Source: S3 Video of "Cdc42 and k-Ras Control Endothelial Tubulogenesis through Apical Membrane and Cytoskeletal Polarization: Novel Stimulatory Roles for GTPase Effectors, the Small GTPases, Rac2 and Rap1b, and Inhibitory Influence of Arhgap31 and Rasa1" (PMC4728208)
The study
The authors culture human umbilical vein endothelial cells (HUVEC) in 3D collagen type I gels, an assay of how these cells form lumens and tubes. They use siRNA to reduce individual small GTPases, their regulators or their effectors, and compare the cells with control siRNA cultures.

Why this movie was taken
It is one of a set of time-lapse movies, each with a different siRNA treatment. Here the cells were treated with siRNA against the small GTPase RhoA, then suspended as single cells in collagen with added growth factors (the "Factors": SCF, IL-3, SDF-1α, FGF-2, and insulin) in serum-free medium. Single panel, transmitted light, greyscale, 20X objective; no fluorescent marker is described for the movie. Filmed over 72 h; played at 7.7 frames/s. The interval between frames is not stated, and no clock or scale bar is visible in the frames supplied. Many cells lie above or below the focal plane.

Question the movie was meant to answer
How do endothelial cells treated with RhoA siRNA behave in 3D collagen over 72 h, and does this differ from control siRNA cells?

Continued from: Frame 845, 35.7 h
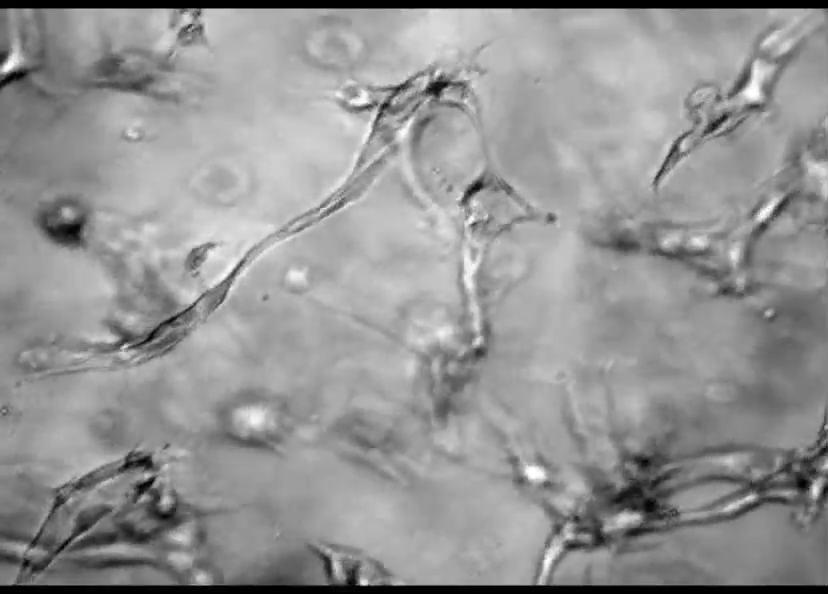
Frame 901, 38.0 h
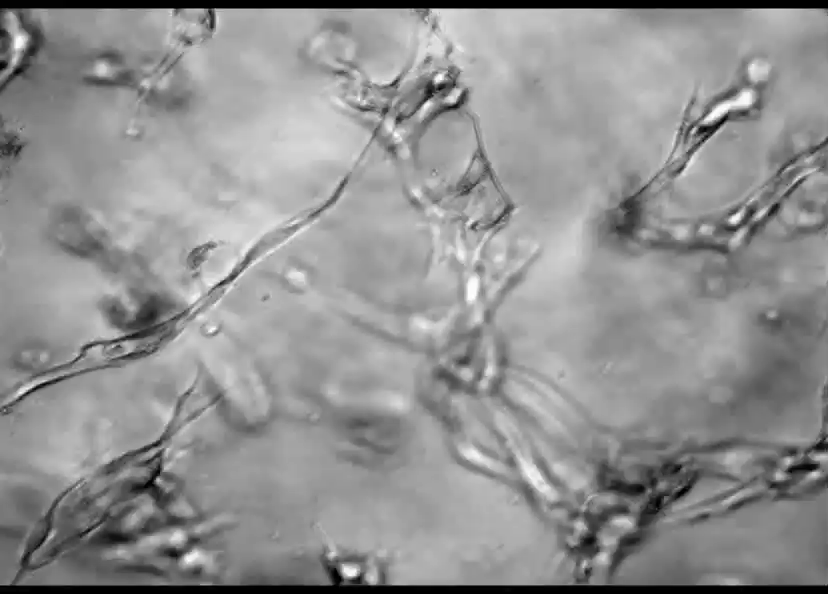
The cells are now rejoining the upper and lower networks by a thicker and more direct route than the stem that failed about three hours ago. A thick cord bridges the central cluster's stem and the lower-right hub by 36.5 h, apparently by filling in around the bright cell between them. By 37.6 h several strands run in parallel there, as if more cells had followed the same route, perhaps along collagen already aligned or cleared. Their fanned, separate edges suggest adjacent cords rather than one lumen wall.

The upper-right bipolar cell extends its lower end onto the right-hand cord by about 36.5 h and keeps that contact, while its upper end leaves the corner cell and rounds into a blunt tip by 36.8 h. Gain and loss at opposite poles fits a cell moving down its new contact.

The arch's left limb reaches the left edge by 36.5 h but becomes thin nearer the arch. The lower-left group sends out a process by 36.5 h that forks by 37.2 h, so protrusion remains vigorous. No continuous lumen is evident.

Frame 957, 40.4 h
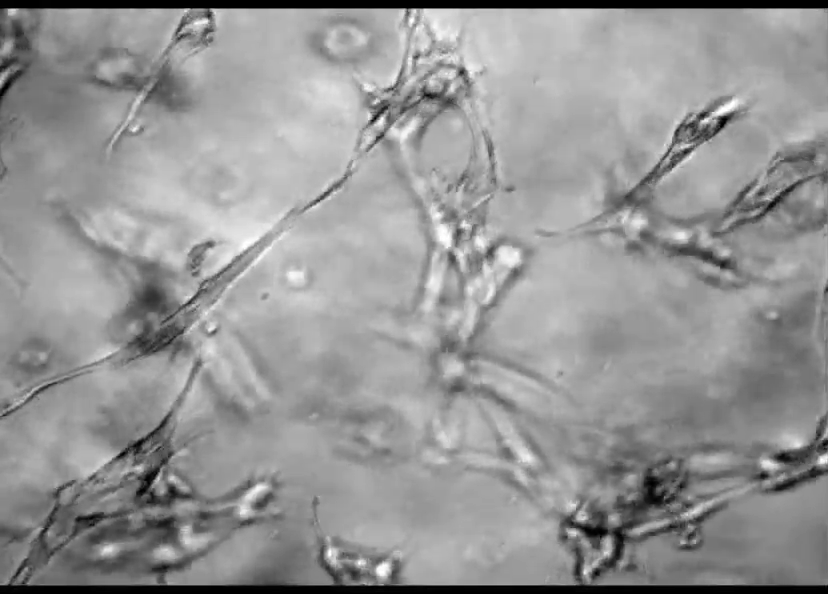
The cells are keeping their long cords under tension while links at the branch points loosen. Below the arch, the single stem through the central cluster opens into two or three cords side by side by about 39.4 h, as the arch's descending branch thickens and runs on past the cluster, probably carrying cells down.

The arch's left limb stays continuous, and its broad segments shift and smooth into a straight spindle by 40.4 h, probably as cell bodies slide along it. A pale gap seen there at 39.6 h closes by 40.0 h, so it was no lasting lumen. Below it, the lower-left group's forked tip resolves into one taut process by 39.2 h and reaches almost to this limb by 40.0 h, though contact is unproven. Such taut, straight shapes suggest that the cells can still pull.

The bridge to the lower-right hub persists but thins into fewer, fainter strands, so the gain in connectivity looks fragile, although some may have left focus. The right-hand cord separates from the bipolar cell's junction by 40.4 h, as that junction sends out a new thin process from about 39.6 h. The bottom cell's filament lengthens to 38.8 h, then shortens by 40.4 h. Protrusion and withdrawal thus remain coupled, without a stable lumen.

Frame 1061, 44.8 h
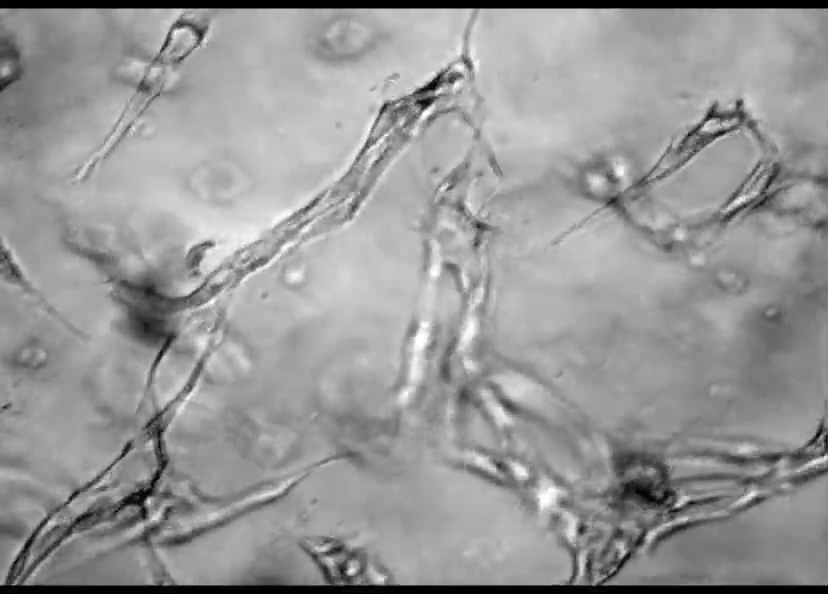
The cells are now pulling long reaches back into fewer, thicker cords while closing new loops. The arch's left limb gives up its hold at the left edge, its tip retreating to a point by 42.6 h and a blunt end by 43.3 h. Over the same period, the limb broadens into a cord with parallel edges and a pale, textured core by 44.8 h, probably as retracted cell mass packs into it. In the central stem, one of the side-by-side cords becomes a straight, pale column with parallel edges from about 41.6 h and keeps that form to 44.7 h. These two are the strongest tube candidates yet, although solid, flattened or defocused cords could look alike.

The lower-left group's process reaches the limb's underside, and a spur growing down from the limb meets a second process by about 44.8 h, so both partners contribute to a double link. Another branch lengthens toward the central bridge.

At upper right, the bipolar cell arches onto its neighbour by 41.1 h, closing a ring that persists, probably around collagen. Its link to the central cluster, present by 41.1 h, breaks by 43.3 h. The central bridge survives and thickens, so I overstated its fragility.

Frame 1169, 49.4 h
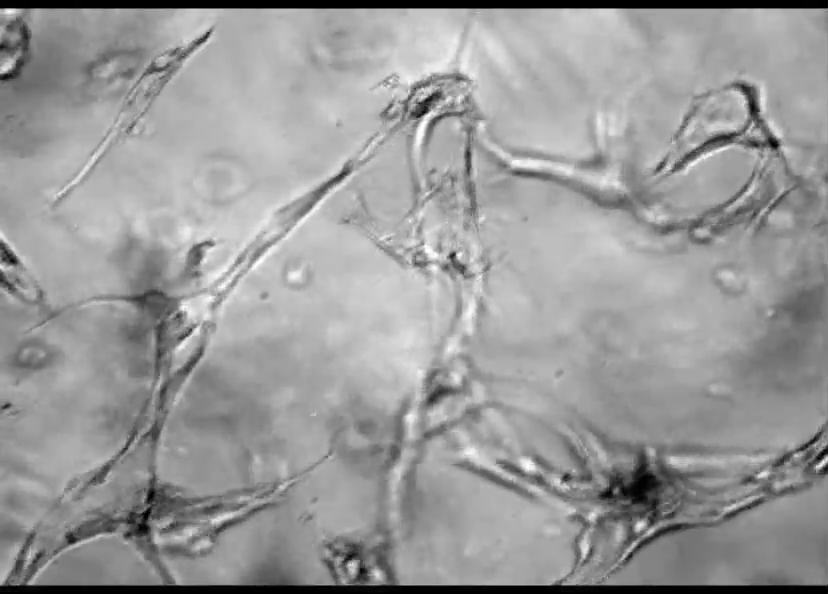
The cells are pulling the separate networks into one connected web, while their tube-like segments keep narrowing. At lower left, the crossed strands widen by 47.1 h into a funnel with a pale sheet between smoothly curved edges, then draw together into a slimmer cord by 49.4 h. Those inward-curving edges suggest cells spread between anchor points under tension; a flattened sheet fits at least as well as a lumen. From the top of these strands a new process curves out toward the left edge from about 46.4 h. The arch's left limb thins to a taut spindle by about 48.6 h, probably as cell mass leaves it, so that tube candidate did not last.

Long reach persists. The upper-right ring loses its free tail by 47.3 h, while its opposite process touches the arch's right limb by about 47.3–47.9 h and broadens at the contact by 49.3 h, so the link is being reinforced. The lower-left branch nearly touches the central bridge by 47.1 h, then ends short of it, as the bridge sends a thick strand down to the bottom cell. The central cluster fans out fine processes, probably exploratory.

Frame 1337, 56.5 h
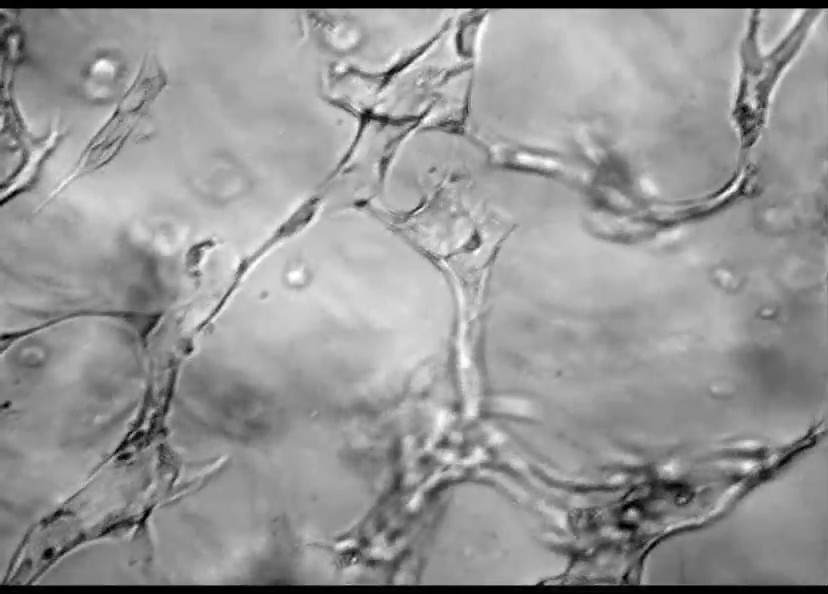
The cells are now trading reach for broader, shared hubs, and most of the field stays connected. The central cluster's fine processes, which I guessed were exploratory, contact the arch's left limb by 50.5–51.7 h and hold, closing a loop. At lower left, the process that curved out from the crossed strands reaches the left edge by about 50.2 h and thickens into a smooth arc by 51.6 h, probably as a cell body moves along it. The lower-left branch gives up its reach toward the bridge, shrinking to a stub between 50.5 and 52.9 h. The crossed strands above it thin to a thread or break free at their lower end by 50.5 h but are joined again by 51.7 h, so junctions can be rebuilt within about an hour.

The upper-right ring narrows and closes by 51.7 h, then its cells send a forked limb upward, redirecting their polarity.

By 56.5 h the arch's top and the lower-left group have spread into flat, scalloped sheets, probably stretched between adhesions by residual tension. In the lower-right hub, separate cords fill in toward one broad mass with a smooth, concave lower edge. The central stem's paired strands merge by 55.3 h into one smooth cord with a pale core, a fresh tube candidate, though solid cords can look alike.

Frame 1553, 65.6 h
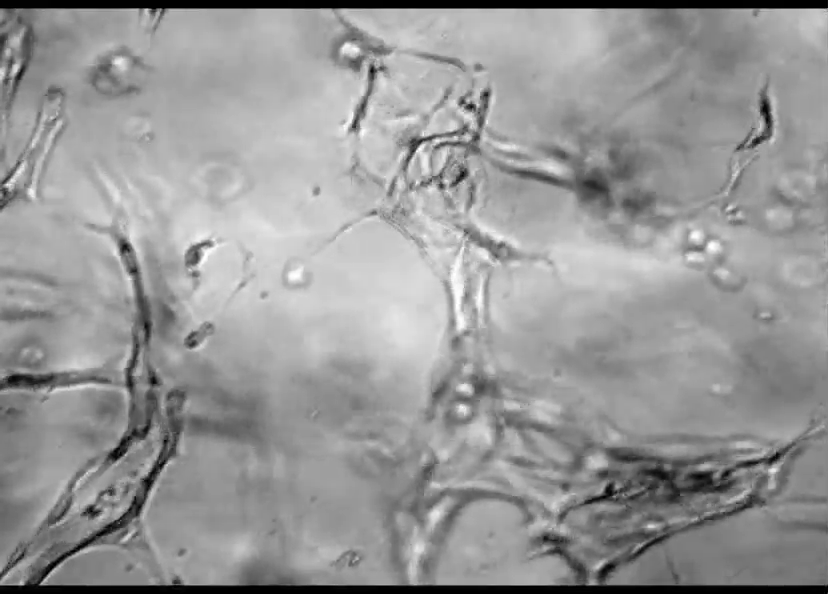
The network is breaking into separate parts while its surviving trunks thicken. The arch's left limb is a thread by about 57.3 h and parts between 59.3 and 59.8 h; its arch side then dwindles to a filament, so the cord apparently failed where cell mass was thinnest. A small dark body that appeared on the limb at about 56.5 h stays at the break and is probably a torn-off fragment. The crescent-shaped body above it is older: it is what remains of the grainy round cell that sat there at the start, now at the edge of a pale, rounded space that matches that cell's original place. The arc to the left edge is also lost by about 60 h.

The freed lower-left group regrows within hours: it becomes a smooth-edged trunk by 61.0 h, sends a tip upward from about 62 h that forks by 63.9 h, and meets a new strand from the left edge at about 63.5 h. Its parallel edges and wide pale interior, with dark granules inside, make it the best tube candidate, although a spread cell sheet could look alike. The lower-right hub likewise becomes a broad wedge with sharp concave edges and a pale, granular interior.

The upper-right limb shrinks to a dark remnant. A few bright round bodies lie at its base by 60.2 h and more gather by 62 h, suggesting local cell death or blebbing. The central stem keeps its pale core but at times resolves into two strands, weakening the single-tube reading, and a new side sprout leaves its top by 65.6 h.

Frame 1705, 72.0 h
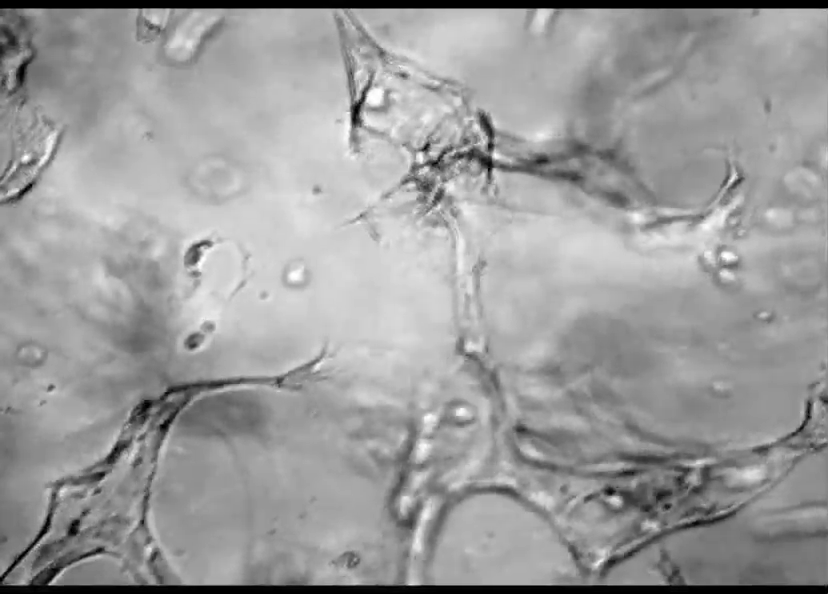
The cells end the movie still redirecting their growth and joining branches. The lower-left trunk puts out a rightward process by 66.6 h and lengthens it into a long forked limb, while its upward tip shortens and is gone by 70.9 h and its left-edge link is lost. Growth thus switches between branches over about four hours. The trunk ends broad, with concave, scalloped edges and dark granules in a pale interior. The lower-right wedge keeps its sharp, smooth edges throughout. Both could be wide lumens seen face-on or cell sheets stretched between anchor points.

The arch's right limb reaches the upper-right remnant by 72.0 h, rebuilding a link beside round bodies that persist. The central cluster tightens into a ruffled knot as its side sprout curls and withdraws.

The central stem narrows, fades around 69.8–70.9 h, then shows parallel edges again: a slender tube, a solid cord, or perhaps a tunnel cleared by MT1-MMP. In other work on this assay, such tunnels let cells move and remodel without further proteolysis (PMC9441561).

By 72 h, cells given RhoA siRNA have migrated, branched and connected, with retraction still active and no lumen proven. Whether this differs from control needs the control movie.

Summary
Endothelial cells assemble vessels by protruding, joining neighbours and clearing space in collagen. Other work links Cdc42/Rac1 to vacuole and lumen formation, MT1-MMP to vacuole fusion and matrix tunnels, and Rho signalling to tube collapse (PMC7307772, PMC9441561). Here, mostly round single cells (0 h) sent out processes from about 1.8 h, met and formed chains by 3.5 h, and built branches by 11–16.4 h. A clear chamber persisted in one cell from about 9 h before crumpling at 20–21 h. Cords joined end to end by 29.2 h. A first stem linked the upper and lower groups at about 28–31 h, tapered and was lost by about 33.8 h, and was replaced by a thicker bridge by 36.5 h. Links kept failing: the long left limb thinned and parted at 59.3–59.8 h. Surviving groups thickened, and from about 60 h to 72 h broad, smooth-edged structures with pale, grainy interiors occupied the lower left and lower right. These could be lumens seen face-on or spread cell sheets. Protrusion and retraction continued throughout.

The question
The RhoA siRNA-treated cells extended processes, migrated, branched and built a multicellular network (16.4, 29.2 and 40.4 h), so the treatment did not block these steps. Two control siRNA movies from the same set show no clear difference in outcome. Control cells also join, draw cords out to threads and lose links. They also end with broad, smooth-edged, pale structures containing dark granules, from about 40 h in one field and 57–66 h in the other; the authors' caption calls the tubes in one of these movies lumen-bearing. Remodelling rate also matches: late in the movie the image pattern changes over one hour by 0.59 here (1 minus correlation), against 0.58 and 0.65 in the controls, and 0.46 and 0.43 in the Arhgap29 and Cdc42 plus k-Ras siRNA movies. One possible difference is timing. Controls had long multicellular cords by about 15 h, whereas a comparable chain here formed near 17 h, broke at 19.6 h, and lasting cords came at 29–36 h. With one field here, two control fields, and unequal starting density and focus, that is not evidence of delay. Knockdown was not measured, and no marker confirms a lumen, so small differences in speed, width or stability remain open.

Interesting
1. Tension persists. Taut cords (40.4 h), abrupt tail retraction (after 32.3 h) and concave edges (72 h) suggest pulling despite RhoA siRNA. In another HUVEC study, RhoA siRNA raised RhoB and did not lower basal myosin light chain phosphorylation (PMC6690958), so compensation is plausible. Confidence: moderate for tension, low for cause. Test: RhoA and RhoB western blots, phospho-myosin staining in these gels, acute ROCK inhibition, and combined RhoA/RhoB knockdown.

2. Chambers open and crumple within about half an hour to an hour (28.3–30.9 h). Vacuoles may fill without being retained, or broad ruffles may mimic them. Confidence: moderate for the shape change, low for vacuoles. Test: confocal imaging of membrane-labelled cells with a fluid-phase dye, alongside control.

3. A cell that never spread may leave a lasting hole in the matrix. A grainy round cell turned pale and granular at about 11 h and shrank to a dark crescent by 38 h. A pale, outlined space at its original place is visible from about 53 h and persists to 72 h; the long limb once passed along this site. The cell may have died and the space may be a gap in the collagen, or a trace left by the limb. Confidence: moderate for the crescent's origin, low for the space. Test: collagen reflection imaging, a caspase reporter, and tracking whether later cells enter such spaces when MT1-MMP is inhibited.

